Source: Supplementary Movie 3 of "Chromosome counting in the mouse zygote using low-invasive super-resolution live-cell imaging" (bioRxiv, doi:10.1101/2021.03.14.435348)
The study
The authors film living mouse (ICR) embryos, fertilised in vitro, with a spinning-disk super-resolution microscope (SoRa), and test whether chromosomes can be counted without removing cells.

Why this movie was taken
It follows a CRISPR-based live label for centromeres. Fertilised eggs were injected with dCas protein and a guide RNA targeting the minor satellite, a repeat sequence of the mouse centromere. The guide carries the dye ATTO550, shown in white on black; the dye is on the RNA itself, so unbound probe can also fluoresce. Single panel, one channel; no separate chromosome marker is shown. Filming starts at the one-cell stage and is said to last about 17 h, covering the time of the first mitosis. The printed clock (apparently h:min) runs from 00:00 to 13:50 in the usable frames, apparently one frame per 10 min. Z-stacks were 101 planes, 0.5 µm apart; how they were projected here is not stated. Scale bar 10 µm.

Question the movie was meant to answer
Where does the minor satellite signal appear in the living embryo, and how do its distribution, number and brightness behave over time?

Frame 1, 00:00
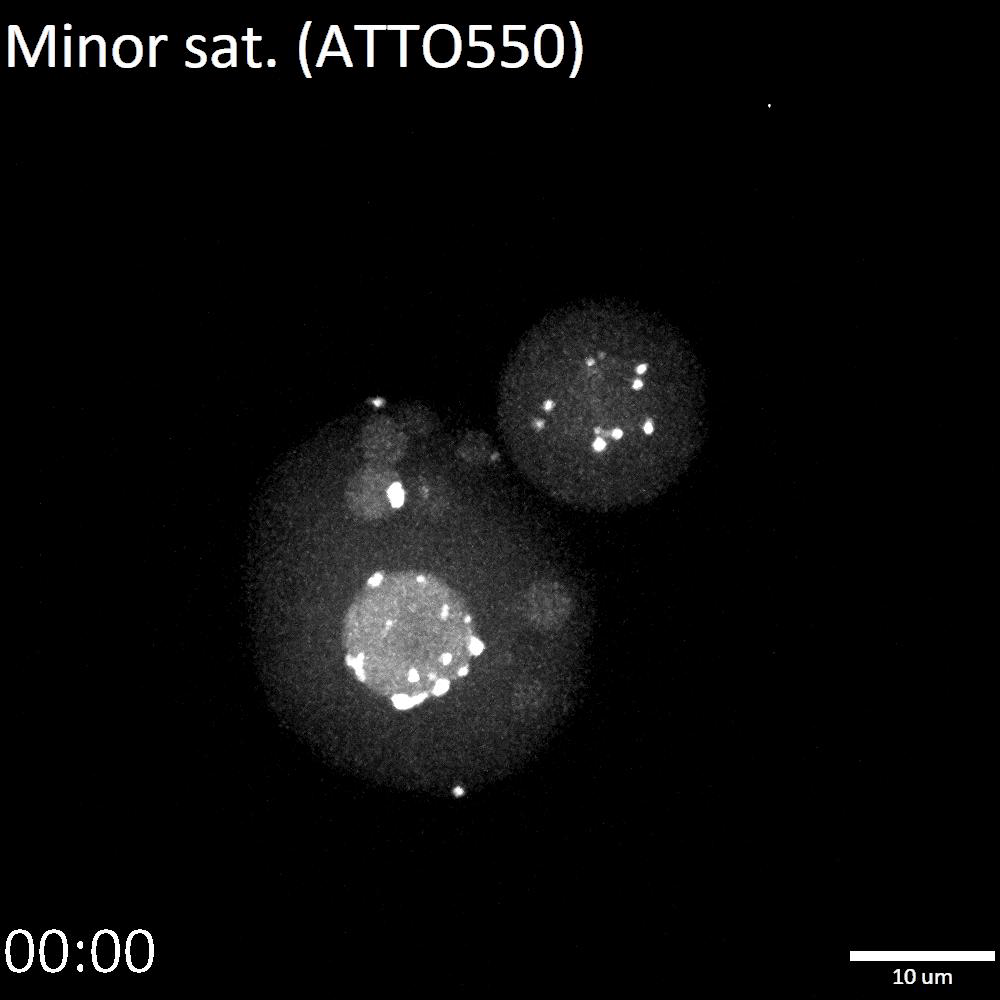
The system is a fertilised mouse egg whose parental genomes are still separate, each in its own pronucleus with 20 chromosomes. Every mouse chromosome except the Y carries minor satellite, the repeat on which the kinetochore normally assembles, near one end. The dCas–guide complex binds this repeat without cutting it, so many probes concentrate into a spot. The movie asks whether these spots can be followed and counted as the embryo approaches mitosis, when the nuclear envelopes break down and the parental chromosomes come together.

The embryo is in interphase. By the scale bar, the two hazy spheres, about 25 and 15 µm across, are too small to be whole eggs and fit two pronuclei; the larger is probably paternal. Their haze is probably unbound probe imported into the nuclei, since the surrounding cytoplasm is nearly dark. The 9 µm body inside the larger one is most likely a nucleolus precursor body that retains probe. Centromeres crowd its surface, as known in zygotes, with others on a smaller body and at the pronuclear edge. About ten foci in the smaller pronucleus, also roughly in a ring, fall short of 20, so centromeres are probably clustered, overlapping in projection, or too weakly labelled to see.

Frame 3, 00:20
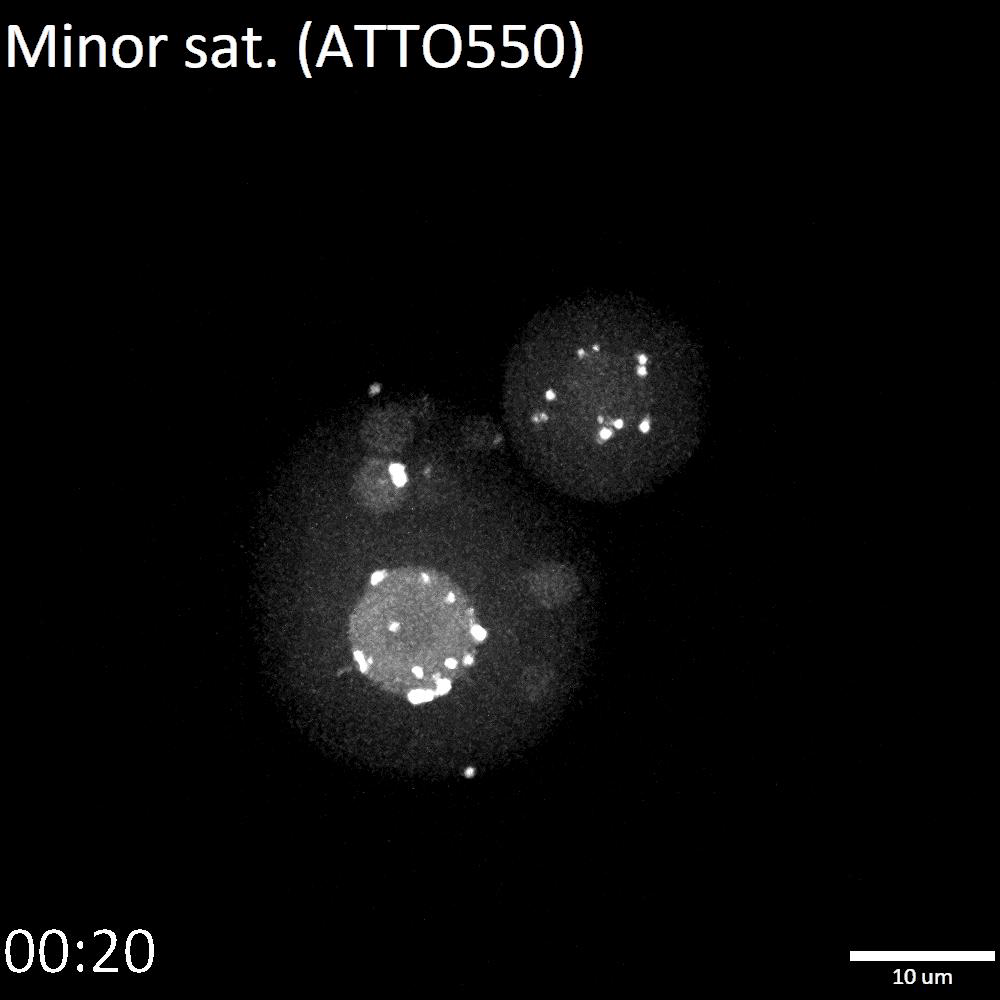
The zygote remains in interphase, with its centromeres tethered rather than free to diffuse. Over 20 min nearly every focus keeps its neighbours: those around the large nucleolus precursor body stay on its surface, and the ring in the smaller pronucleus drifts with little rearrangement. Both pronuclei still hold their haze within sharp outlines, so their envelopes are evidently intact.

Within this stable layout, the centromeric chromatin changes shape locally. A faint streak over the large precursor body gathers into a compact spot by 00:20, and a thin extension projects from a cluster at its edge into the nucleoplasm from 00:10 onward. Minor satellite is probably loosely packed here and can be drawn into threads, although movement during the z-stack could also smear a focus. The focus on the smaller body becomes two-lobed, and a dim spot in the smaller pronucleus resolves into a pair. These could be separating neighbours or replicated sisters, but rotation alone could reveal them, so a higher spot count need not mean more centromeres.

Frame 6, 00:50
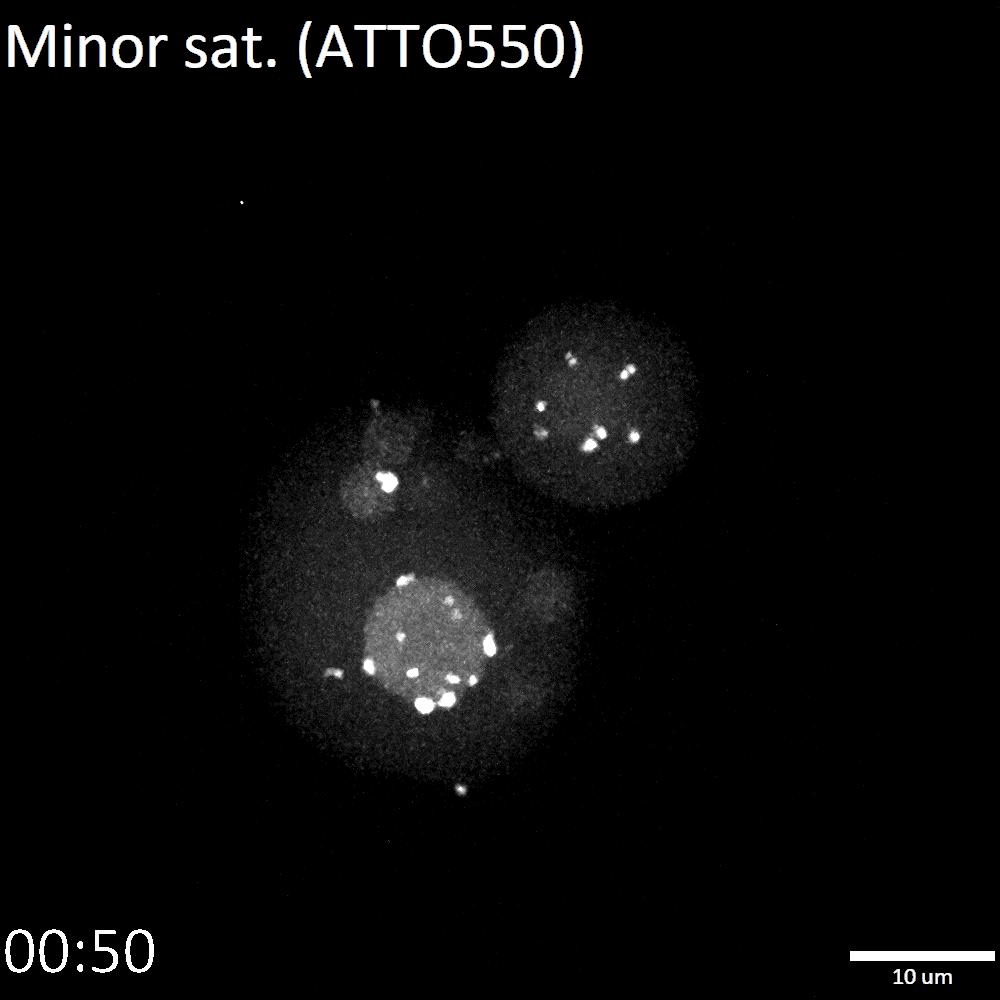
The zygote is still in interphase with both envelopes evidently intact, but one minor satellite focus in the larger pronucleus now lies clear of the main precursor body. The thin extension lengthens to 00:30, then gives way by 00:40 to a compact, brighter spot about 2 µm from the body, which is two-lobed by 00:50. This supports stretched centromeric chromatin that probably recoiled, rather than simple smearing. The outer focus roughly keeps its place relative to the smaller body, while the large body and its attached foci shift 1.5–2 µm away. The focus may therefore be anchored elsewhere in the nucleoplasm and have been pulled off as the body moved, although pronuclear rotation could produce part of this shift in projection.

In the smaller pronucleus, one pair of foci fuses at 00:40 and separates again by 00:50, while a faint neighbour disappears. Such reversible changes reinforce the caution about counts: they probably reflect orientation and resolution, not centromere gain or loss.

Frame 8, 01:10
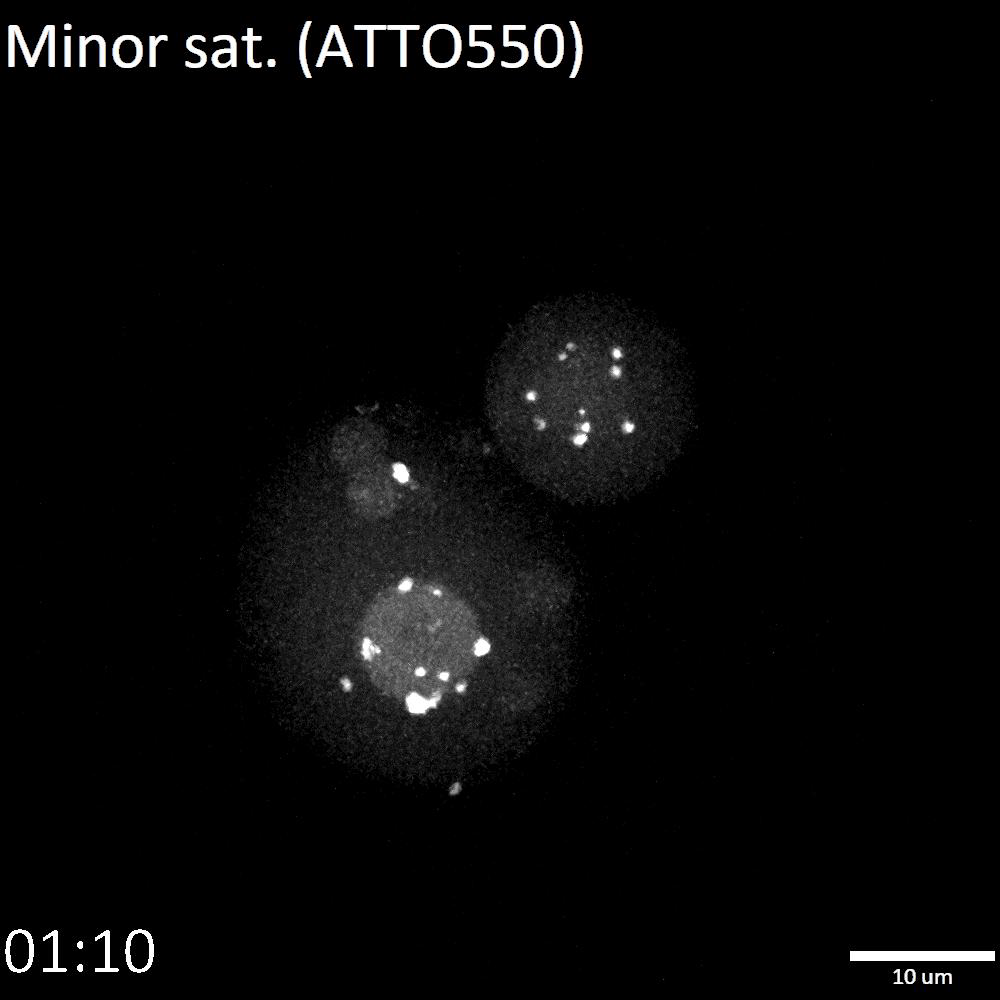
The zygote stays in interphase, with haze still confined to both pronuclei, while its centromeres reposition locally. In the smaller pronucleus, two pairs of foci widen over both steps, from about 0.5–0.6 µm to 0.9 and 1.2 µm, and a small extra spot appears in the lower cluster. Neighbouring centromeres probably drift apart or turn into view; replicated sisters seem less likely, since cohesin normally holds sister centromeres close until anaphase.

In the larger pronucleus, the precursor body and its chromatin probably turn or deform slightly. Two large foci on its surface merge by 01:00 and remain joined, and a spot on its face fades as the nearby edge cluster becomes ragged, possibly by joining it. The detached focus comes about 0.7 µm closer to the body, which weakens my earlier idea of a separate anchor; a flexible link to the body, or rotation, also fits. One smaller body shifts about 2 µm by 01:10, while the bright focus stays beside its neighbour.

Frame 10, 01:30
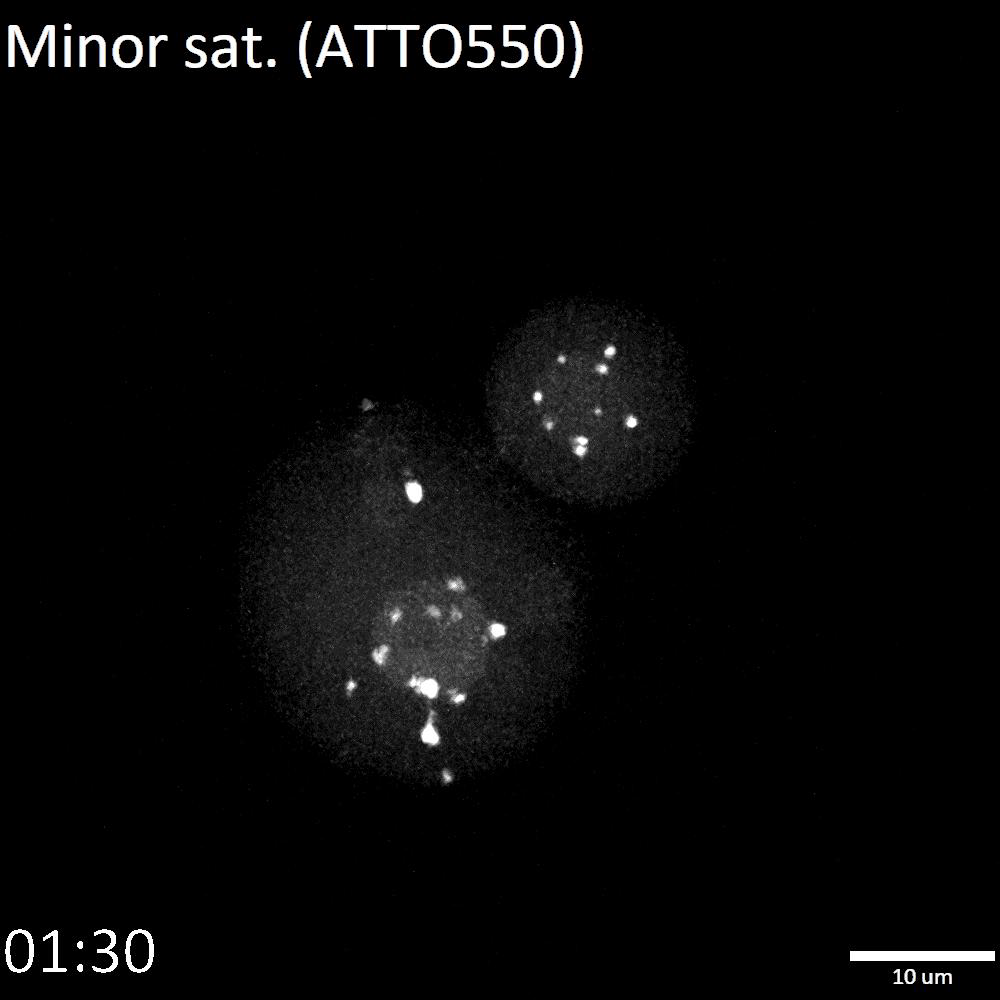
The zygote remains in interphase, but a large minor satellite cluster on the main precursor body is drawn out and divides. It lengthens into a rod about 2.4 µm long by 01:20; by 01:30 one bright focus stays at the body surface and another lies about 3 µm farther out, its thin tail pointing back toward the first. Compliant centromeric chromatin was probably stretched between attachments, with a faint strand perhaps still joining the two. Several centromeres probably shared the cluster, so its split need not mean sister separation. What pulls is not visible.

Both the main precursor body and the smaller ones lose contrast while the nucleoplasmic haze persists, so they probably retain less probe, although a focus change could contribute. Fainter foci appear across the large body's face, consistent with rotation or clusters opening. In the smaller pronucleus the ring persists, but one pair now reads as a single spot, again making the count depend on orientation and resolution.

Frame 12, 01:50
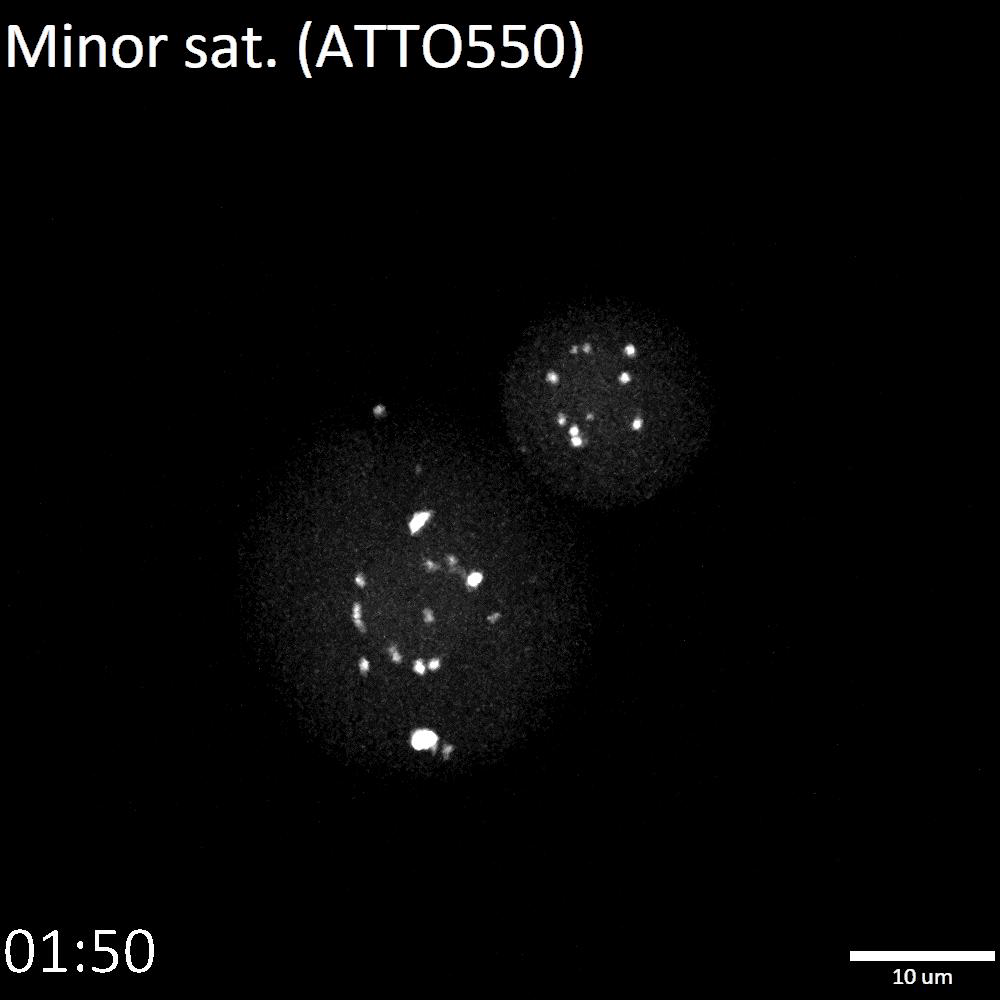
The zygote still holds two outlined pronuclei, but the larger one is losing its haze. Nucleoplasmic signal there falls by about a third in 20 min, against about a tenth in the smaller pronucleus, so bleaching alone does not explain it; its envelope may be starting to leak, or its import to slow. Most of the large centromere cluster has now left the main precursor body. By 01:40 its bright surface part is gone, leaving dimmer foci there, while the outer focus is larger and elongated. By 01:50 that focus is compact and about 5 µm beyond the ring. The stretched cluster therefore probably recoiled outward and re-merged, so the split at 01:30 was transient. Overlap in projection remains possible.

The other bright focus lengthens to about 2 µm by 01:40 and approaches the ring. Both events suggest deformable chromatin under local pulling.

The precursor body has almost lost its contrast, yet centromeres still outline a ring of similar size. The body probably persists while retaining less probe; the sharp foci make defocus less likely. Ring neighbours shift unevenly, so rigid rotation alone does not fit. In the smaller pronucleus, the lower pair widens and closes again, while a faint spot resolves into two, leaving about ten foci.

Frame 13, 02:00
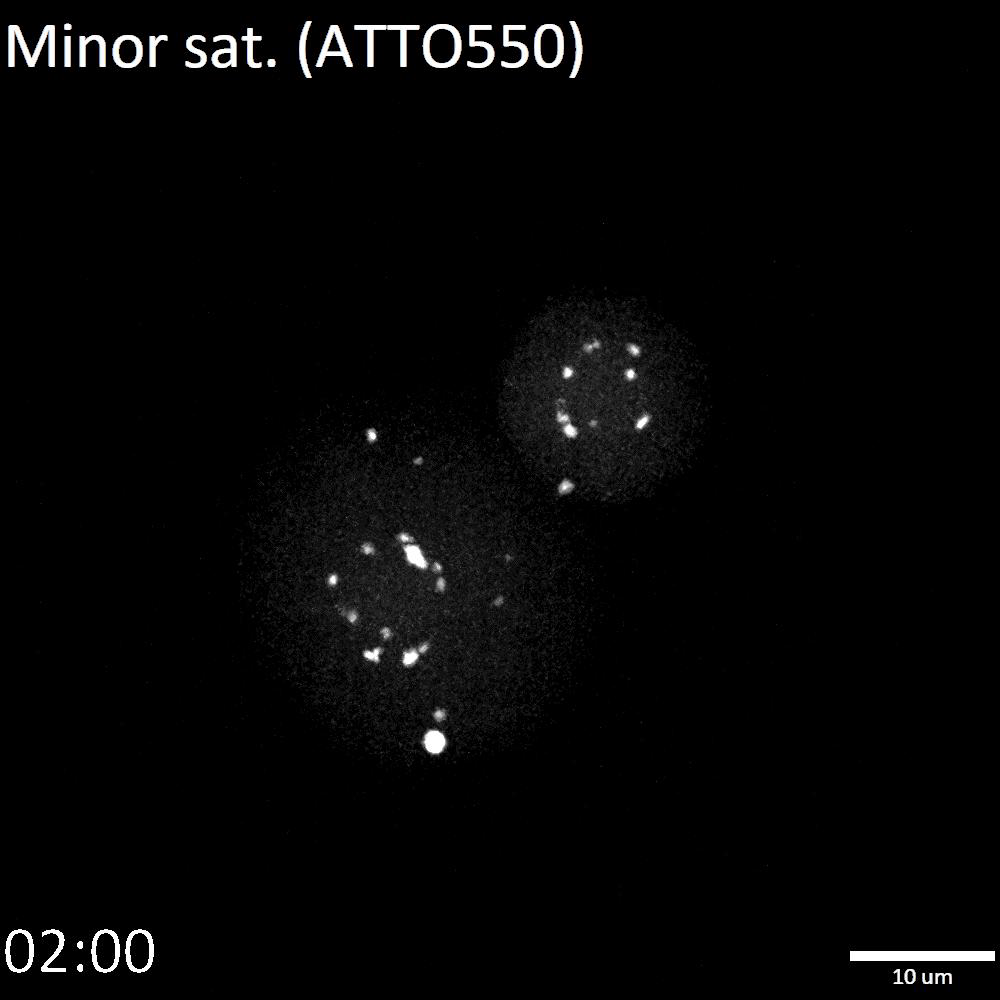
The larger pronucleus is probably losing its envelope barrier while the smaller one keeps it. Haze in the larger falls by about half in 10 min, though its outline is still visible, and the smaller barely dims. Unbound probe is therefore probably leaking out, and late prophase now fits better than interphase; slower import could contribute. Centromeres in the larger pronucleus also rearrange more than in most intervals. The ring around the main precursor body shifts about 2 µm away from the smaller pronucleus, but a dim focus on its near side hardly moves. That focus is therefore probably not on the body.

Where two bright foci sat near the ring at 01:50, one elongated focus now lies on it with dimmer neighbours. The two probably joined or overlapped as the body moved, though their identities cannot be traced across 10 min. The far detached focus stays in place but becomes rounder, about 1.4 µm wide, consistent with relaxing chromatin. Its dim companion swings to the side facing the ring, suggesting local rotation or a flexible link.

A new bright focus appears at the edge of the smaller pronucleus, facing the larger one. A peripheral centromere may have moved into view or gained probe, but its origin is unclear. The smaller pronucleus otherwise keeps its ring, with one pair merging.

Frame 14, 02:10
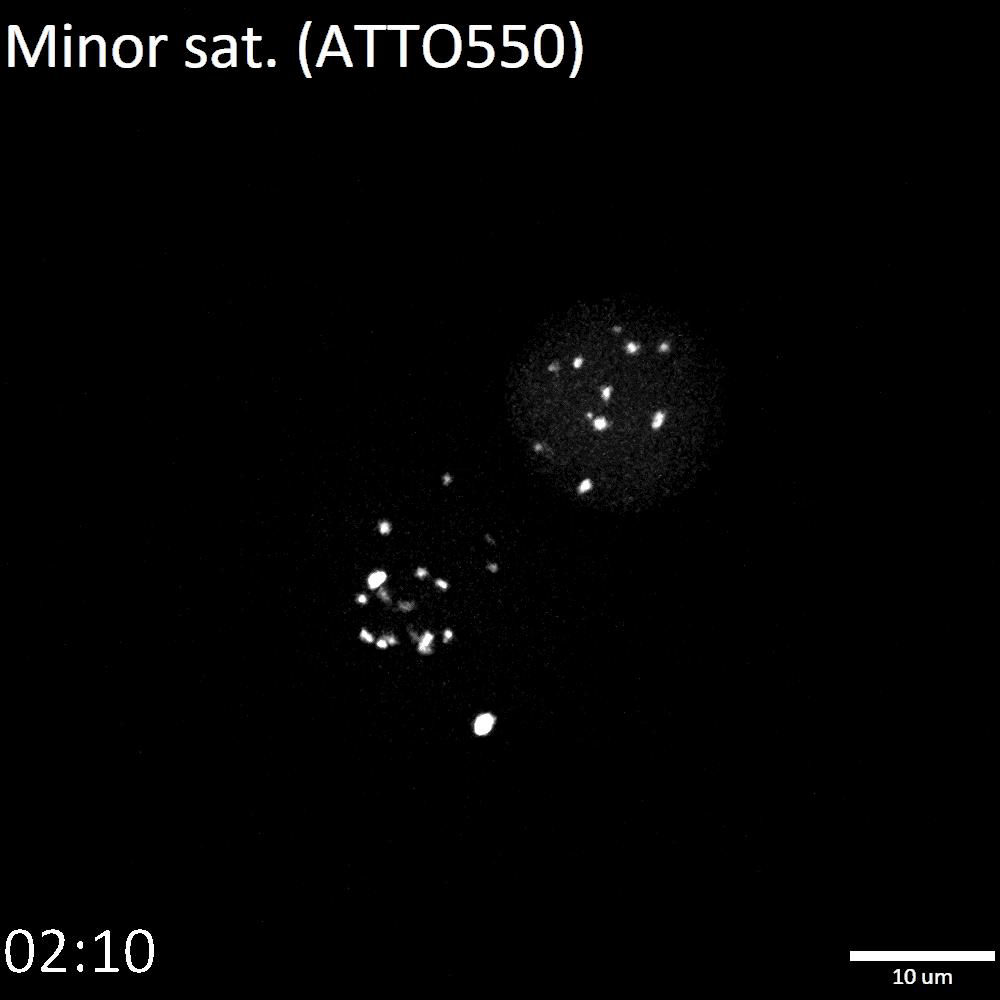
The zygote is entering mitosis, and the larger pronucleus has evidently lost its envelope barrier first. Its probe haze, already weakened by 02:00, is now almost gone along with its outline, while the smaller pronucleus keeps most of its haze, about a quarter dimmer than 10 min before. Unbound probe has therefore probably escaped and been diluted in the cytoplasm; bleaching or dimmer illumination should have affected both pronuclei alike. The bright foci persist because that probe is held on minor satellite.

Without the barrier, the larger set of centromeres draws together: the ring shrinks from about 8 to 5–6 µm, and outlying foci lie closer to it. Chromosome condensation, loss of envelope and precursor-body attachments, and early microtubule forces could all contribute, but none is labelled.

In the smaller pronucleus, centromeres leave their ring and spread through the still-enclosed nucleus, probably as its precursor body dissolves. My "interphase" label may have run too late: the main precursor body's loss of contrast from about 01:10 and the stretching clusters could already have been prophase.

